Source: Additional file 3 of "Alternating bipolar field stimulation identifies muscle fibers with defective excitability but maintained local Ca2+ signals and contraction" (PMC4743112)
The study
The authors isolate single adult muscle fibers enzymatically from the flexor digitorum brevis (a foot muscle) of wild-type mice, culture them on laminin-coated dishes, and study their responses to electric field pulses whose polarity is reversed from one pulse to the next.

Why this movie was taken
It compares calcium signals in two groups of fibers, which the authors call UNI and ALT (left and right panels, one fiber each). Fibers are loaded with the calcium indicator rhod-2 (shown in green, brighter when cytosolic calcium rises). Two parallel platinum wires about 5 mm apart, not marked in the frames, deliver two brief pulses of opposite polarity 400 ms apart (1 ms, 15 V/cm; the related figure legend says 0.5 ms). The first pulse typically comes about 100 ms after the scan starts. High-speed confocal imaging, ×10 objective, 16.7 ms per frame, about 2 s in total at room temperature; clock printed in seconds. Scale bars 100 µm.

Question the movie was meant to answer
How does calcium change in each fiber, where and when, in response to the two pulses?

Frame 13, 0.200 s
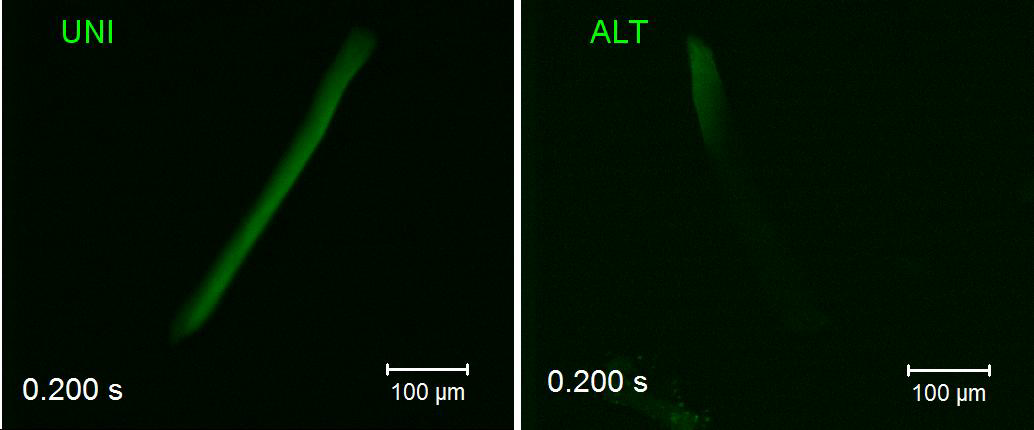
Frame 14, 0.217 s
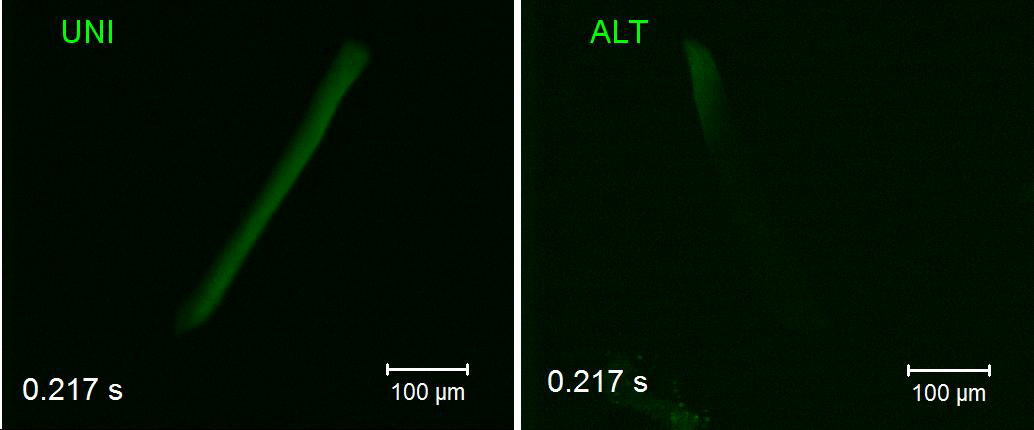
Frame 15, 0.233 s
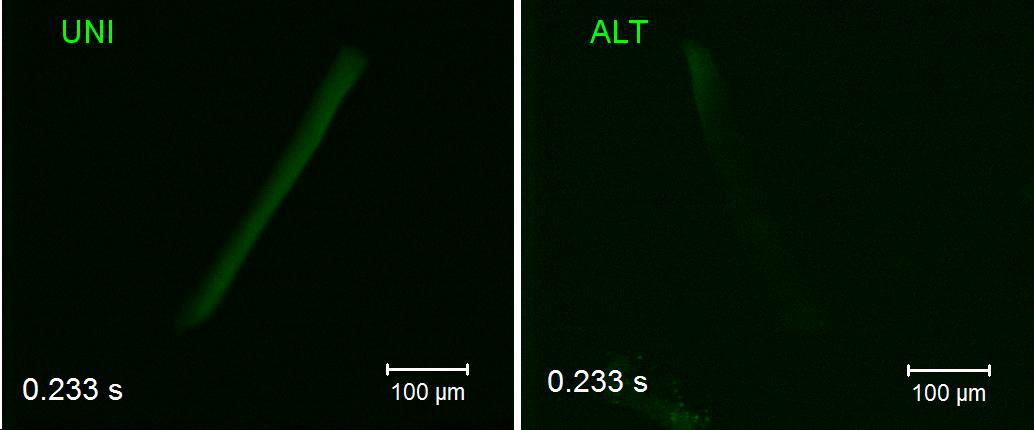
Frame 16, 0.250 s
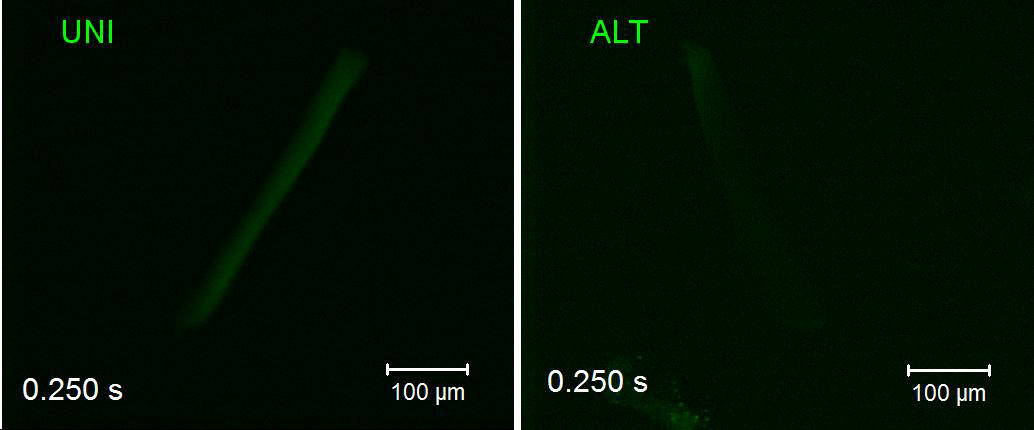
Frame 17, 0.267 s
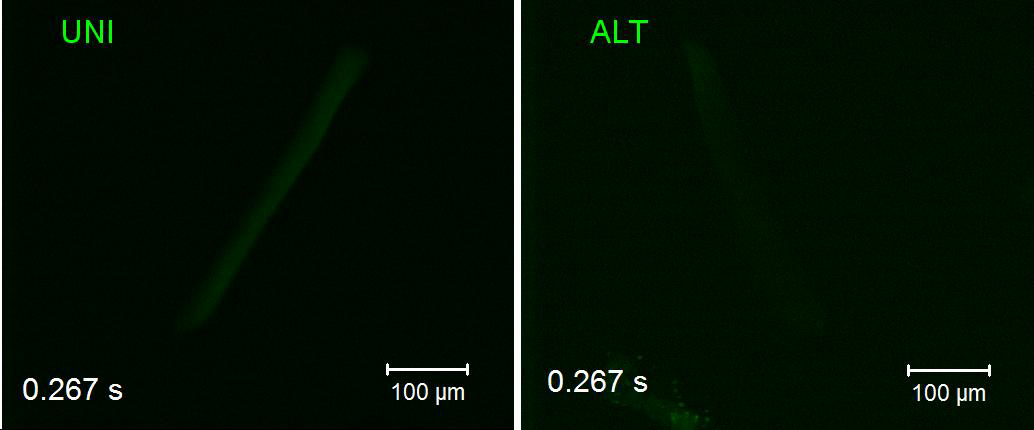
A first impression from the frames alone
The late rise at one UNI end after the reversed pulse may reveal which end fires first. Seen: at 0.200 s the whole fiber is bright, while at 0.600 s the squared-off end has reached only about half the fold-rise of the rest and completes it by 0.616 s. My earlier note could not separate scan phase from later excitation. The printed clock gives about 16.66 ms per frame (1.983 s over 119 intervals), so the nominal 400 ms interval is almost exactly 24 frames and both pulses should fall at nearly the same scan phase. Inference: the difference then depends on polarity, with excitation starting near the squared-off end for pulse 1 and at the opposite end for pulse 2. Conduction alone should take only about a millisecond or so, thus anodal hyperpolarization may add delay. Stimulator jitter of a few milliseconds could mimic this.

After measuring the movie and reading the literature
Late calcium rise at one muscle fibre end
In one healthy muscle fibre, one end is caught earlier in its calcium rise after the second, reversed pulse, but that end is incomplete after both pulses and a single shift of about one millisecond matches the two, so the movie cannot show which end fired first.

What could not be tested comes first. There is no trigger record, no fast scan along the fibre, and no polarity mark for this fibre, and the effect does not clearly repeat (0 of 2 other fibres). The claim about which end fires first therefore rests on one fibre and one pair of pulses.

In an electric field a muscle fibre is depolarised at the end facing the cathode and hyperpolarised at the other, so an excitable fibre should fire from the cathodal end. The first reader took the late brightening of one end after the reversed pulse as a sign of that order.

The late brightening is real. At the squared-off end, frame 37 reaches 0.54 of the value in frame 38, whereas frames 13 and 14 are equal; the lower half behaves alike after both pulses. Saturation, repeated frames and shortening do not explain it.

The contrast is less clean than described. A fully risen region loses about 30% in one frame; the squared-off end does not between frames 13 and 14, so it was still rising after pulse 1 as well. At row 70 it was 0.69 complete after pulse 1 and 0.39 after pulse 2. A single shift of 36 rows (32-40) superimposes the two ramps to within 0.06, about 1.2 ms if lines fill the frame; a cruder estimate gave 2-3 ms. My inference is that the microscope draws each frame from the top and catches the top of the fibre during its calcium rise. A travelling front alone would have to crawl at about 0.05 m/s.

The source of the offset is undecided. Timing or chance variation is slightly favoured because one uniform shift fits and because another recording with the same printed clock is complete at similar rows. Against this, slightly more shift is wanted at the extreme end, and a calcium peak at 1-2 ms, reported for such fibres, is short for a 4 ms ramp. Polarity is uncertain too: the figures mark pulse 1 positive at the top, but the top end responds first in two of the three movies with local responses.

In Additional file 5 neither end lags in two recordings, though that fibre lies lower in the field; Additional file 4 is spoilt by movement.

The source paper draws its end traces too coarsely to show such an offset. The same group later tested the idea by line scan and found latency shifts below 3 ms on reversal. Idea and size are ordinary; only a hint from one fibre is left. A recorded trigger, line scans, or a scan rotated by 180 degrees would decide.

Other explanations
1. Polarity decides which end fires first (first reader): about 40% for the offset. For: size matches known latency shifts; residual shift slightly larger at the end; in this fibre 39/15 runs from 0.86-0.90 at the top to about 1.05 lower down, hinting that the top was cathodal for pulse 1. Against: the top is behind after both pulses; 0 clear repeats; polarity unknown. Figs 1, 3, 4 and 5 mark pulse 1 as positive at the top, which would make the late end CATHODAL at pulse 2; but in Additional files 3 (ALT) and 4 (TTX) the top responds first, so polarity is not constant across recordings.
2. Stimulus timing offset or ordinary onset variation: about 55% together. For and against as above; the nominal 24-frame interval predicts only about 0.1 ms, and no trigger is recorded.
3. Conduction alone without scan phase: under 5%.
4. Motion, focus, splice, saturation: under 5%.
5. Smaller rather than later response at the top: minor; frame 38 is 0.92-0.94 of frame 14 there.

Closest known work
PMC5557004 (opened, section 3.3 and Discussion; figure not seen): same group, cultured FDB fibres, calcium at the same fibre end with stimuli of opposite polarity, by line scan. Phasic fibres: similar latency under 2 ms for either polarity. A delayed fibre: latency shifts by less than 3 ms on reversal. Same: question and size of effect. Differs: one end, 5-day cultures. Left as new: only an unreplicated two-frame hint of position along one fibre.
PMC4743112 (source, opened): cathode depolarises, response propagates; no latency by polarity.
PMC4425971 (opened at passages): same laboratory, averages trials of the same polarity; no end-to-end delay in the passages found.

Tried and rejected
Pre-rise in frames 12/36 as a pulse clock: nothing convincing. Shortening as a clock: pulse 2 shortens slightly less, twitch size and delay inseparable. Neighbouring fibres in Additional file 4: one shows row-graded 37/38 of 0.85-1.14 over rows 0-60, as scan phase predicts, but propagation from its lit lower end would too; another is already bright at rows 0-36 in frame 37, which speaks against pulse 2 being late in that recording; both move. Additional file 4 pre-TTX by row: the top 37/38 of 1.02-1.18 becomes 1.45 in fixed bands, so no reliable lag. Additional file 5 by column: 1.33 or more everywhere in both pulses, but that fibre lies lower in the field, so its null is weaker as a test of scan phase. TTX and zero-Na+ transients too local to compare. First segmentation clipped the dim end in frame 37, replaced. Velocity searches found no usable value.

